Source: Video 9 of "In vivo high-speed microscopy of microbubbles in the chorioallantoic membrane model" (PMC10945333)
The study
The authors inject Definity microbubbles (gas bubbles with a lipid shell) into the blood of living duck embryos grown outside the shell. They apply one 5 ms ultrasound pulse (about 1 MHz, 0.5-3.5 MPa across the study) to the chorioallantoic membrane (CAM), a thin vascular membrane, and film how bubbles, vessel walls and blood respond.

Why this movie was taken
The high-speed camera records only fractions of a second, so a second, slower camera (60 frames per second) followed the same field for longer. This is a single-vessel view (40x objective) in transmitted brightfield, greyscale, with no fluorescent marker; red blood cells are visible without a label. Single panel. The pressure and vessel diameter for this movie are not given. The printed clock runs from -2.080 to +3.398 s; zero is presumably the ultrasound pulse. The caption speaks of a minute timescale, but the clock covers only about 5.5 s. The value of the small red bar marked 1 is not stated.

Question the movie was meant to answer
Does the vessel's shape or width change after the pulse, where, and does any change last?

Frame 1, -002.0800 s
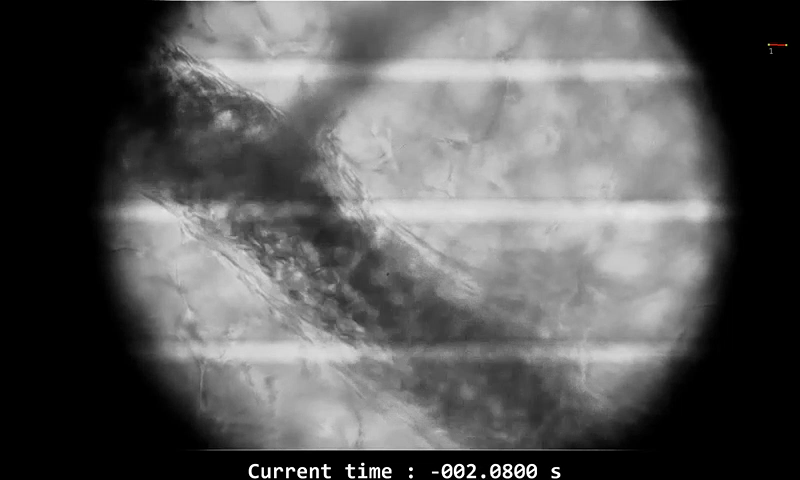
A large vessel of the duck chorioallantoic membrane carries blood diagonally through the tissue, and a blurred side vessel appears to meet it near its upstream or downstream end; one still cannot give flow direction or tell artery from vein. The CAM is the embryo's respiratory surface: the heart drives blood through its arteries into a dense capillary sheet for gas exchange, and veins return it. Haemoglobin in the packed, nucleated red cells absorbs light, so the lumen is dark and grainy against the paler surrounding membrane. Fine parallel strands flank it, probably the endothelium, its mural cells and perivascular matrix seen edge-on. This wall holds the vessel open against blood pressure with elastic and, where muscle is present, contractile tension.

The ultrasound pulse will make circulating microbubbles expand, collapse and perhaps jet, loading that wall from inside. The test is whether it recoils, constricts or stays deformed. Definity bubbles are about red-cell size or smaller, and I cannot identify any here; the tiny dark speck over the lumen could be anything.

Two seconds before the presumed pulse, the vessel is filled, both margins are continuous where in focus, and no blood has visibly leaked. This is the baseline width and contour.

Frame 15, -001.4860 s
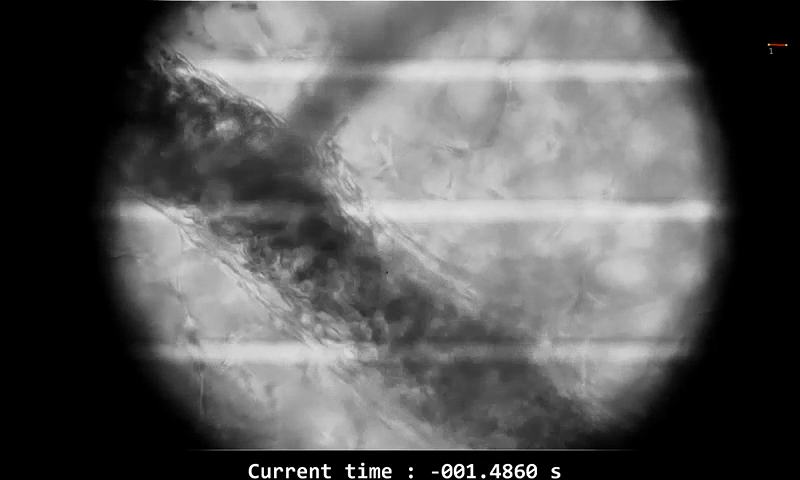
Blood runs through the vessel past the side-vessel junction and on downslope, while the wall holds the same course, so the circulation is working before the pulse. Along the lower margin the red-cell pattern is so reshaped between frames that single cells are hard to follow by eye, but the texture as a whole shifts away from the junction, nearest the wall by roughly a third of the blood column's width in 33 ms and faster deeper in, as expected of flow slowed by wall drag. That marginal layer stays paler and more open than the core, perhaps because fewer cells overlap in the thinner edge of the lumen or because plasma collects near the wall; focus could contribute.

The dark speck over the lumen stays put as blood passes, which argues against a freely circulating microbubble. The margins shift only slightly, probably from pulse or embryo movement, with no sustained narrowing, bulge or leak. This gives a baseline of normal variation against which to judge the pulse.

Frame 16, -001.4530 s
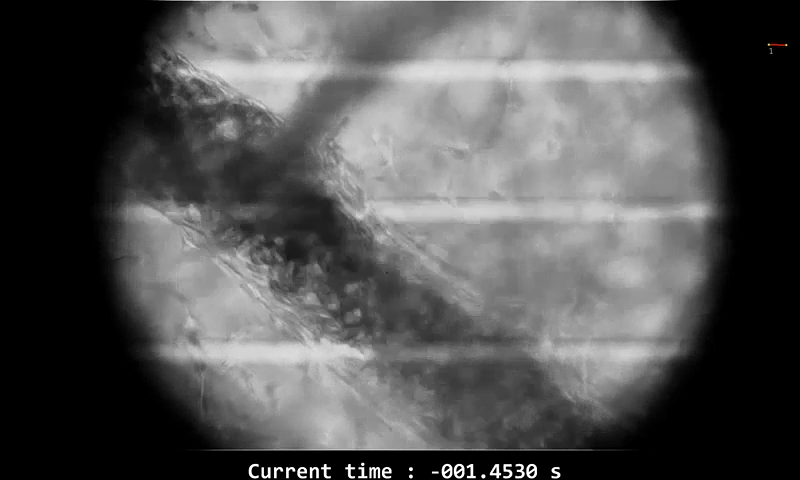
Flow is fast enough to replace most of the visible red-cell arrangement within 33 ms. Along the lower margin, the elongated pale and dark groups have given way to discrete pale patches between dark cells; the pattern has run downslope by several cell lengths, nearly half the blood column's width, while cells turn and overlap differently. If avian red cells are roughly 10 µm long, that is on the order of 1 mm/s. The patches are probably plasma gaps or cells turned to absorb less light.

Just past the side-vessel junction the core looks darker, but bare membrane on both sides of the vessel dims in the same strip, so this is a lighting step and says nothing about how tightly the red cells are packed.

Both walls keep their spacing and contour, with only a slight shared shift, so nothing suggests active narrowing or widening. The speck does not follow even that shift, so it is probably on the optics or camera.

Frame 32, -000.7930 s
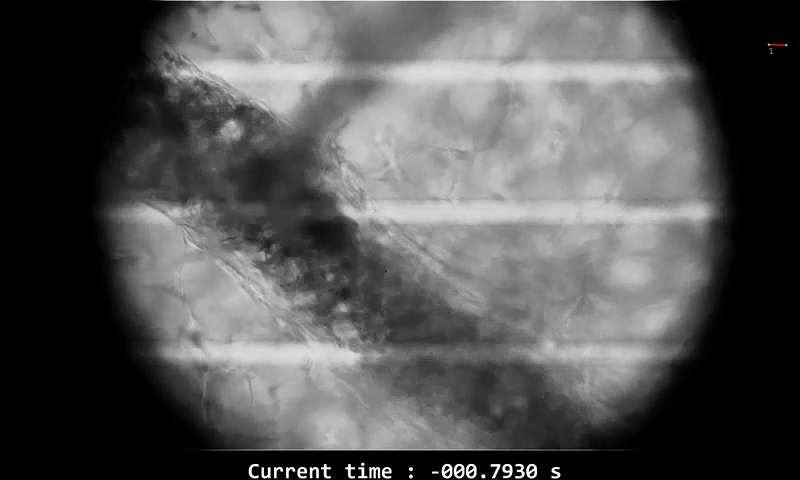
Blood keeps flowing downslope through a vessel of steady width. Over these 0.66 s, probably two or more heartbeats if the embryo's heart runs at the 3-4 beats per second typical of bird embryos, both walls keep their course and spacing apart from slight shared shifts. Any pulsatile widening is therefore too small to see here, and nothing suggests a spasm or slow drift in tone before the pulse.

Red-cell groups along the lower margin are repeatedly replaced, and the pale marginal layer varies in width while the wall stays put, so the edge of the dark blood column is a poor measure of small changes in diameter. The core just past the junction stays dark because that strip of the field is still dimly lit.

In the side vessel, blurred light and dark packets travel toward the junction, so it drains into the main vessel. Two streams joining in the direction of flow is the pattern of a vein and its tributary, so this is probably a venule. A round pale spot near the upper wall stays in place, so it is probably fixed to the wall or overlying tissue; its identity is unclear.

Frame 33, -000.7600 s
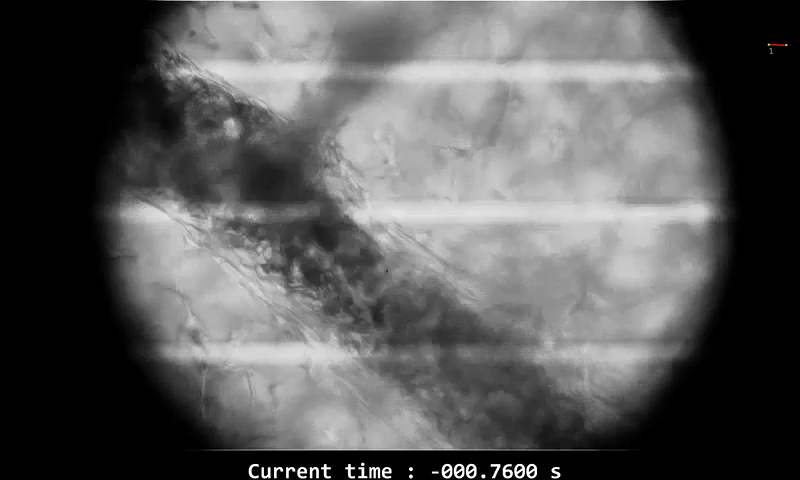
Flow again renews the visible red-cell arrangement within 33 ms, while the vessel keeps its width. Blood still runs downslope past the junction, joined by the side vessel's stream. The core just past the junction now looks paler and more broken, but the bare membrane beside the vessel brightens in the same strip, so the lighting has stepped back up and no change in cell packing need be assumed. Blood at the junction itself, outside that strip, varies in darkness, perhaps as the two streams mix unevenly.

Both walls shift together by a small amount while the speck stays put, which fits whole-tissue movement and supports the speck being on the optics. The pale spot near the upper wall stays nearly in place but looks narrower, perhaps because passing cells partly cover it. Nothing suggests constriction or leakage before the pulse.

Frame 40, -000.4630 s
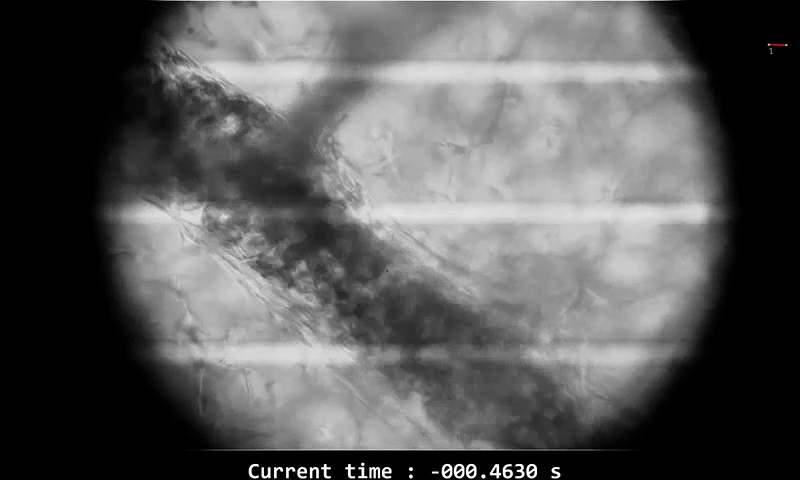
Blood keeps flowing downslope through a vessel whose wall is mechanically quiet. This 0.3 s probably spans about one heartbeat, yet the red-cell pattern along the lower margin is replaced at every 33-66 ms step, so flow never visibly stalls between beats. Speed could still pulse undetected, because the texture can be followed only as an average over many frames. The side vessel's packets still move toward the junction, which keeps a venule with its tributary the likelier reading.

Beside the lower wall, opposite the junction, a pale cell-poor gap comes and goes and now lies between the wall fibres and the red-cell column. Shifting plasma-rich layers or cell packing probably account for it, exaggerated by the bright illumination band there. The wall itself does not move outward with it, so this is not dilation. The side vessel darkens again near the junction after a paler phase, within its usual fluctuation.

The round pale spot stays in place but has become patchier and more diffuse, which supports passing cells partly covering a fixed structure. Neither wall shows sustained narrowing, bulging or leakage before the presumed pulse.

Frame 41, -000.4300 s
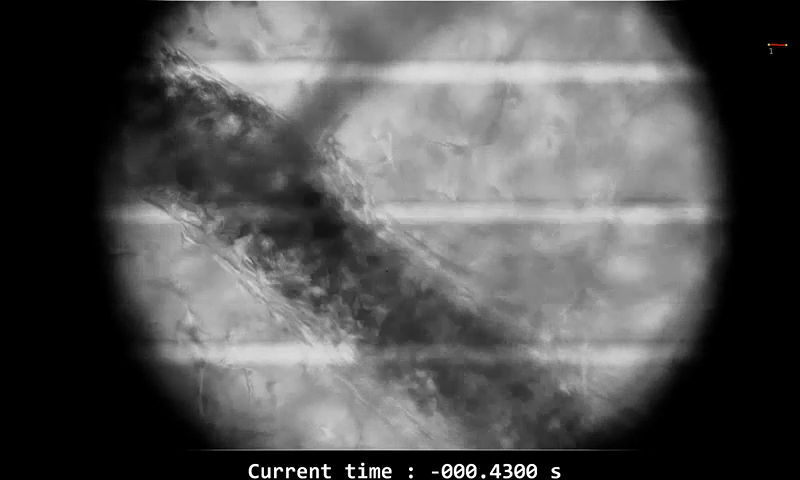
Flow refills the cell-poor gap beside the lower wall, opposite the junction, within 33 ms. The pale space between wall fibres and red-cell column is now largely occupied by grey, cell-laden blood, while the fibres keep their course. That rapid filling supports my reading of a passing plasma-rich pocket or loose cell packing carried along by the downslope stream, and argues against any local widening, since vessel tone probably could not change and reverse this quickly.

Farther along the same margin, the rounded pale outlines have given way to finer, more streaked groups between dark cells. Cells sheared along the wall and turned to different angles could look this way, though motion blur may contribute. The core just past the junction looks dark again, but the strip of field crossing it, bare membrane included, has dimmed with it, so this is lighting rather than denser blood.

Both walls keep their spacing, with no bulge or leak, so the baseline still holds about 0.4 s before the presumed pulse.

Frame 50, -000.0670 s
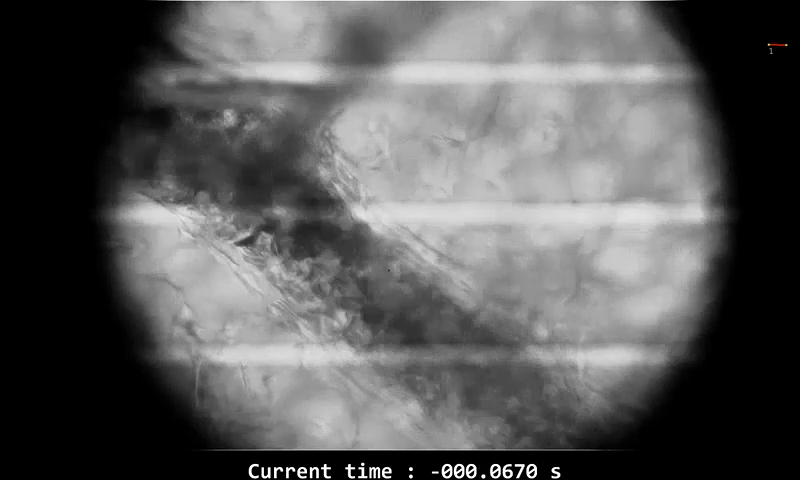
The vessel and its surrounding tissue are jolted abruptly for the first time. The wall stayed quiet and blood kept renewing through -0.100 s, but by -0.067 s the upper wall upslope of the junction is broken into sideways streaks, and nearby membrane and the side vessel look displaced with it. The pale spot and both walls below stay close to their usual places. If the camera reads the image row by row, this is probably a lurch of a few milliseconds caught in the upper rows, not a local kink or constriction. Smooth muscle could not contract that fast.

The brevity fits a 5 ms ultrasound pulse pushing tissue directly or through bubbles, although the clock has not reached zero. It may be slightly offset, or the embryo may have twitched. Whether the lower rows show tissue before the lurch or after recoil is unclear.

Beside the lower wall, red cells look crisper, including one sharp dark profile. That could mean briefly slower flow or a focus shift. No leak is visible.

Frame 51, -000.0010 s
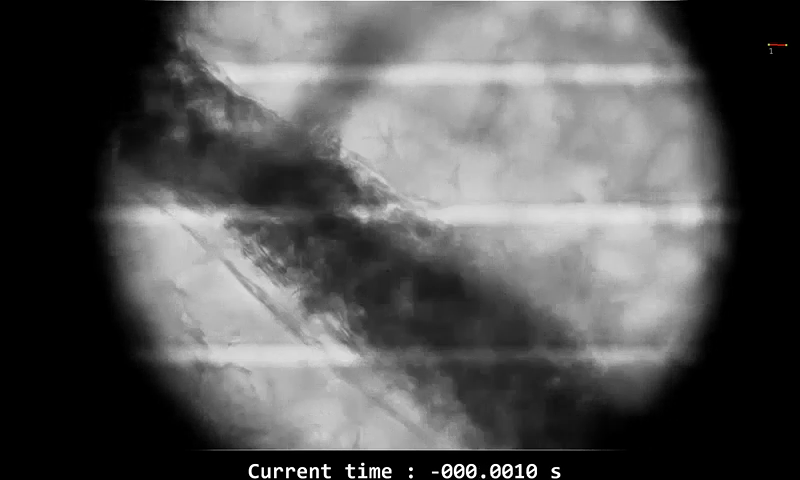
The jolt has left the vessel in a new configuration: within 66 ms, its blood column past the junction has become darker and roughly a quarter to two fifths broader. The upper-side boundary there has moved well outward, while the lower wall fibres stay close to their old line, so sideways drift alone does not explain it. The speck has not moved, so the tissue moved relative to the camera. The bare membrane is no dimmer than just before, so the darker core means more haemoglobin in the light path, through a deeper lumen or denser blood. Upslope, the torn upper wall is continuous again, so the lurch itself was brief.

This is too fast for muscle relaxation. Sound or bubble forces probably distended the wall passively, or pushed the tissue in depth so that a wider, deeper part of the lumen is seen. The blurred upper boundary and altered fibre focus favour at least some depth shift, so true diameter is uncertain. A pale gap now separates the lower fibres from the red cells, perhaps plasma or tilted wall. The diffuse upper edge is not clear evidence of leakage.

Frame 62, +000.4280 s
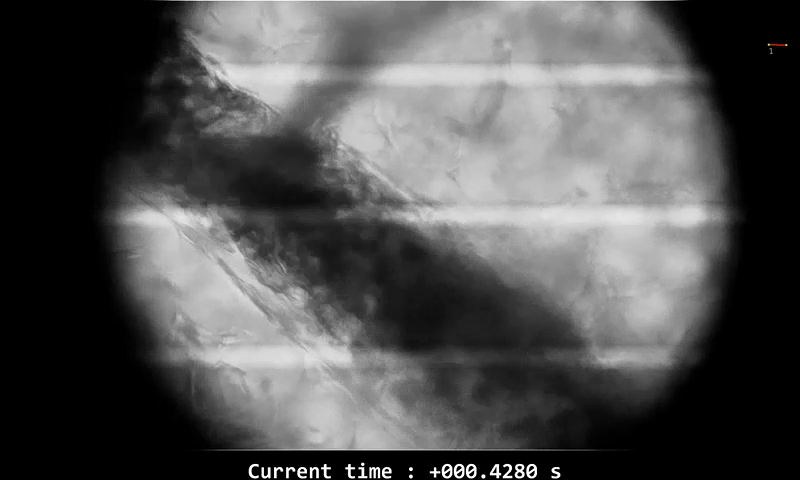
Blood in the main vessel now runs backwards. From +0.032 s the red-cell groups beside the lower wall become easy to follow: the curled group and its neighbours move upslope, toward the side-vessel junction, against the downslope stream seen before the jolt. At first they creep at about a seventh of the earlier speed, then gain pace, and groups deeper in the column go the same way. Slower marginal layers brought into focus could not reverse direction, so the pressure difference along this vessel has probably reversed, through obstruction, leakage or rerouting beyond the field, none of which is seen here. The side vessel still appears to drain toward the junction.

The widened outline persists: the outer edge past the junction has not returned after 0.43 s, and nearest the junction it edges farther out. Purely elastic stretch would probably recoil faster, so lasting displacement, tilt or deformation of the wall fits better. Loosely packed cells have spread into the pale gap inside the lower fibres, favouring lumen or tilted wall there over empty tissue. An oblique dark streak now persists in the neighbouring membrane, perhaps a small vessel entering focus or filling; leakage is not established.

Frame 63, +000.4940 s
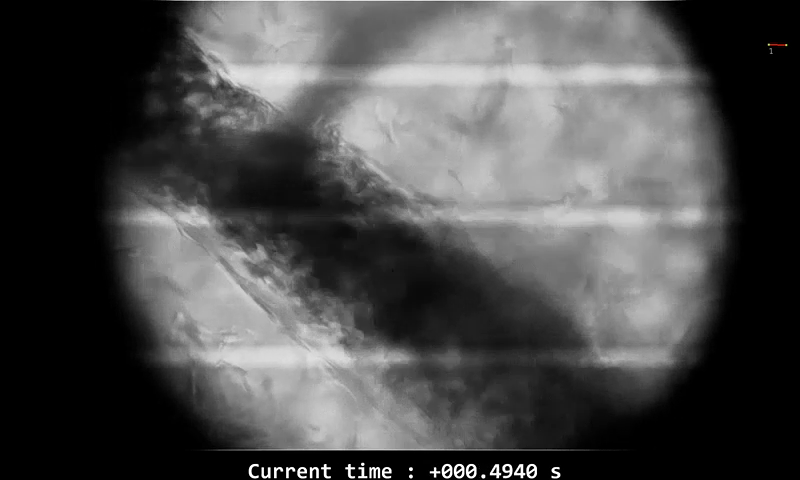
The reversed flow continues and is gathering speed. Over these 66 ms the cell groups inside the lower fibres reshape but can still be matched, shifted upslope by about a quarter of the vessel's original blood-column width, roughly twice the pace of the first creep. The lumen is therefore open and perfused, yet blood near the wall is still far slower than before the pulse and going the other way. This argues against stasis, and the steady advance from step to step does not look like a single heartbeat's surge. The lower fibres also look sharper, so a small focus change may add to the difference in texture.

The vessel keeps its altered shape: its blurred outer edge past the junction stays displaced, with no recoil over this interval. The tissue just outside that edge and the core beside it look greyer, but bare membrane right across the field dims in the same strip, so this is a lighting step and not blood leaking into the tissue.

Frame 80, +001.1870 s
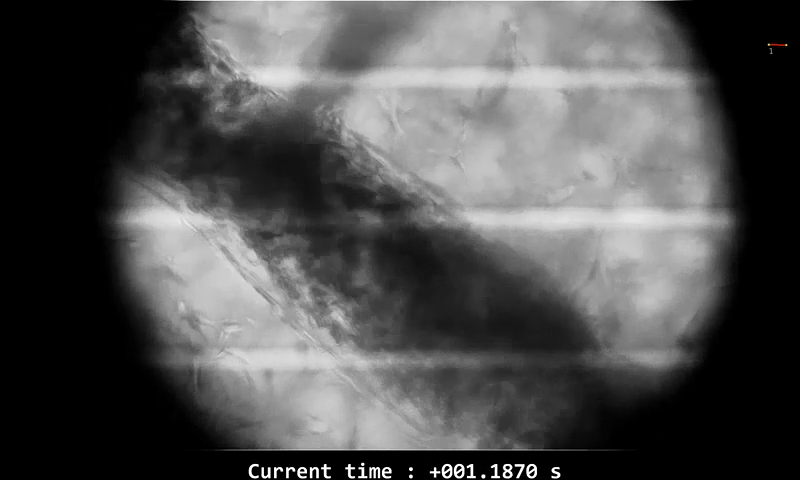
The vessel goes on widening while its reversed stream carries on. By +1.187 s the blood column past the junction is roughly half again as broad as before the pulse, because the upper-side boundary keeps creeping outward while the lower wall fibres stay near their old line. Star-shaped strands in the membrane just outside that boundary are pushed away from the lumen, whereas membrane farther off and on the opposite side moves much less. Shared drift would carry all of them alike, so the wall is probably being pressed outward into its surroundings, slowly enough for yielding matrix, loss of muscle tone or rising internal pressure to explain it.

Fine strands in the membrane and the upper wall's fibres sharpen, so a change in depth or tilt accompanies the widening and keeps true diameter uncertain. Inside the lower fibres, red cells travel upslope at about a third of their earlier, opposite speed. The core past the junction looks paler from about +1.06 s, but the membrane beside it brightens in the same strip, so cell packing need not have changed. No red cells spread beyond the wall.

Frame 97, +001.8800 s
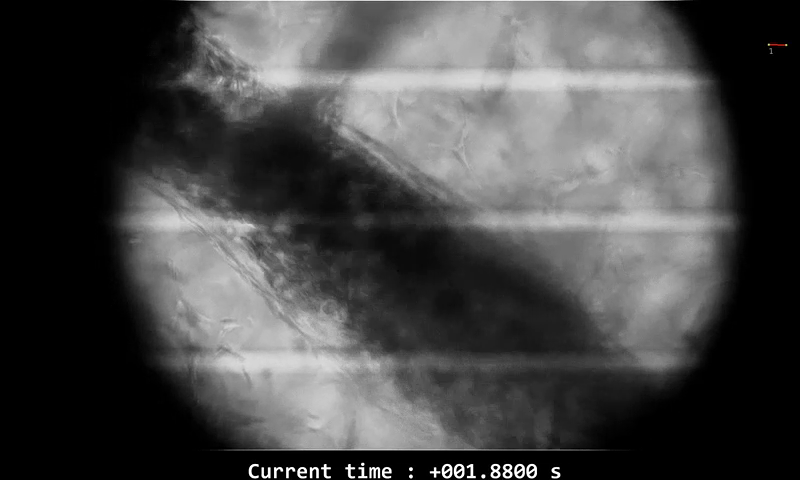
The vessel is still dilating. Over about 0.7 s the outer edge past the junction moves farther out at most points, and the blood column there is now about 40-90% broader than before the pulse, most in its far stretch. The lower side does not follow by anything like as much, and the star-shaped strands beside the upper wall, probably stromal fibroblasts or matrix, keep being carried outward ahead of it. So this is widening rather than drift of the membrane as a whole. A progressive change over seconds would allow time for relaxing smooth muscle, for creep of the wall and matrix, or for continued filling under higher pressure; the movie cannot choose between them, and some tilt persists.

Red cells inside the lower wall still travel upslope, opposite to their pre-pulse course, and faster toward the middle of the column than beside the wall. The core past the junction looks darker from about +1.5 s, but the whole strip of field crossing it dims then. A round dark patch within it appears only now; it could be a cell cluster, and I would not call it a bubble or clot. No red cells spread among the strands.

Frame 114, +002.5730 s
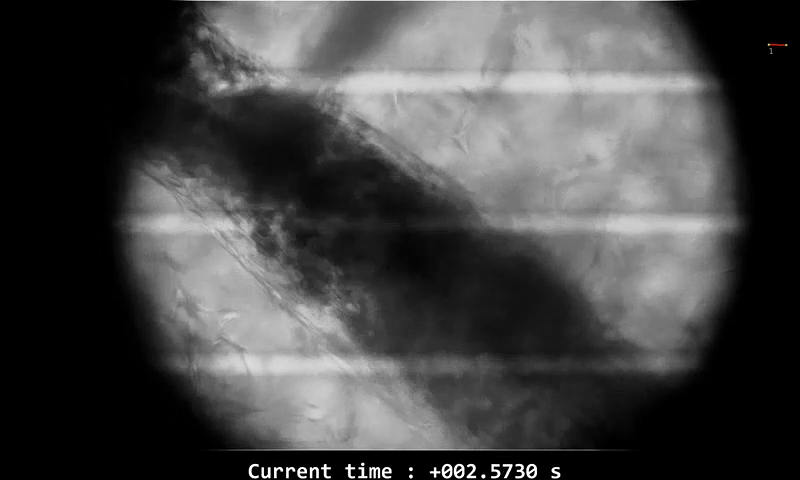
The vessel has widened again, to about 1.6-2 times its pre-pulse blood-column width past the junction some 2.6 s after the presumed pulse. Its outer edge has moved farther out and looks firmer against the membrane, with no recoil toward the earlier contour, while the lower wall's fibres, blurred in the last note, are traceable again near their old line. That blurring was probably reversible tilt rather than progressive wall damage. Changing depth still prevents a true diameter measurement, but the one-sided outward push on the neighbouring membrane makes real distension likely.

Red cells inside the lower wall regroup, from pale loose streams to a looped cluster and then darker, more closely packed cells, and the groups keep travelling upslope, opposite to their pre-pulse direction and at roughly a third of that speed. The round dark patch in the core vanished within about 0.13 s, which favours transient cell packing over a fixed clot.

The side vessel darkens and its edges become clearer, mainly through denser blood or a focus change. No spreading red cells indicate rupture.

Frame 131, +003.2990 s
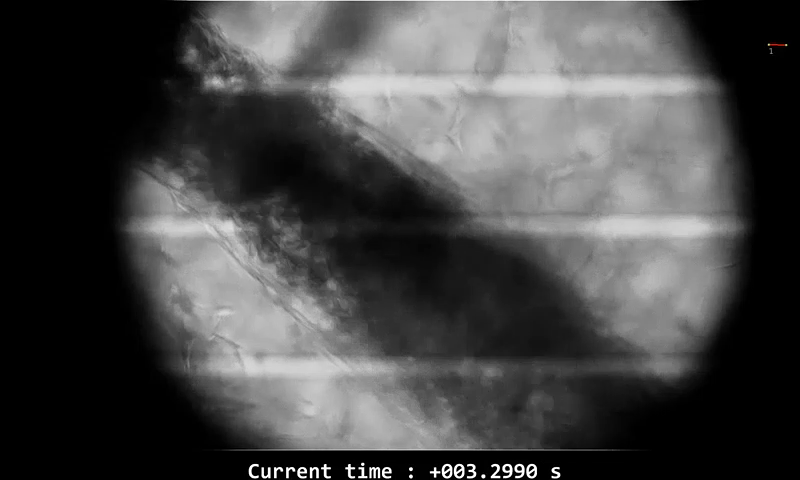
The widening has nearly levelled off: 3.3 s after the presumed pulse the blood column past the junction stays at about 1.6-2 times its pre-pulse width, and its outer edge has scarcely moved over the last 0.7 s. The star-shaped strands outside it have crept only a little farther from the lumen, so there is no sign of elastic recoil or constriction. An outward force now balanced by wall and matrix tension would look like this, though it could also be a wall that has yielded and is simply holding its new shape. The far lower fibres blur again while nearer ones stay sharp, supporting reversible tilt.

Red cells inside the lower wall still stream upslope, passing from rounded pale profiles to a broader, looser layer that reaches farther into the column. The fibres beside it do not move outward, so that layer is probably shifting cell packing or plasma content rather than more widening. The side vessel becomes paler and softer, reversing its earlier darkening.

The vessel has thus been wide and running in reverse for seconds without visible rupture. Whether either change is permanent remains unresolved.

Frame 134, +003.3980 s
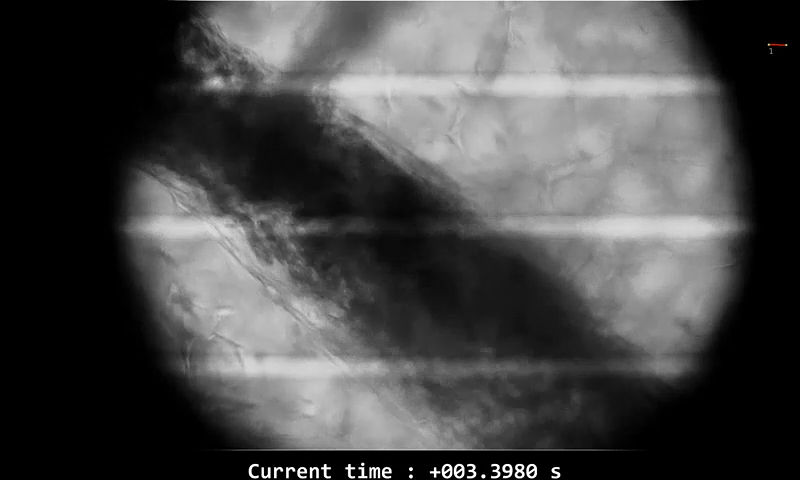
The vessel ends the recording open, widened and still running in reverse. Inside the lower wall the red-cell groups keep much of their pattern from one 33 ms step to the next and move upslope, toward the side-vessel junction, at about a third of the pre-pulse speed. That rules out stasis in this stretch, but it also shows that normal flow has not returned: before the pulse the same layer ran downslope too fast to follow cell by cell.

The broad pale layer from the last note is already changing: upslope, darker blood now lies closer to the lower fibres, while the far end of the column looks more loosely packed. The fibres themselves barely move, which supports shifting cells and plasma rather than a change in vessel width.

The outer edge past the junction holds its far-displaced position almost 3.5 s after the jolt, with no visible recoil, constriction or spreading blood. A stretched wall or matrix, lost muscle tone, or higher pressure inside could each hold this shape, with some contribution from altered depth. Later recovery and subtle leakage of plasma without red cells remain untested.

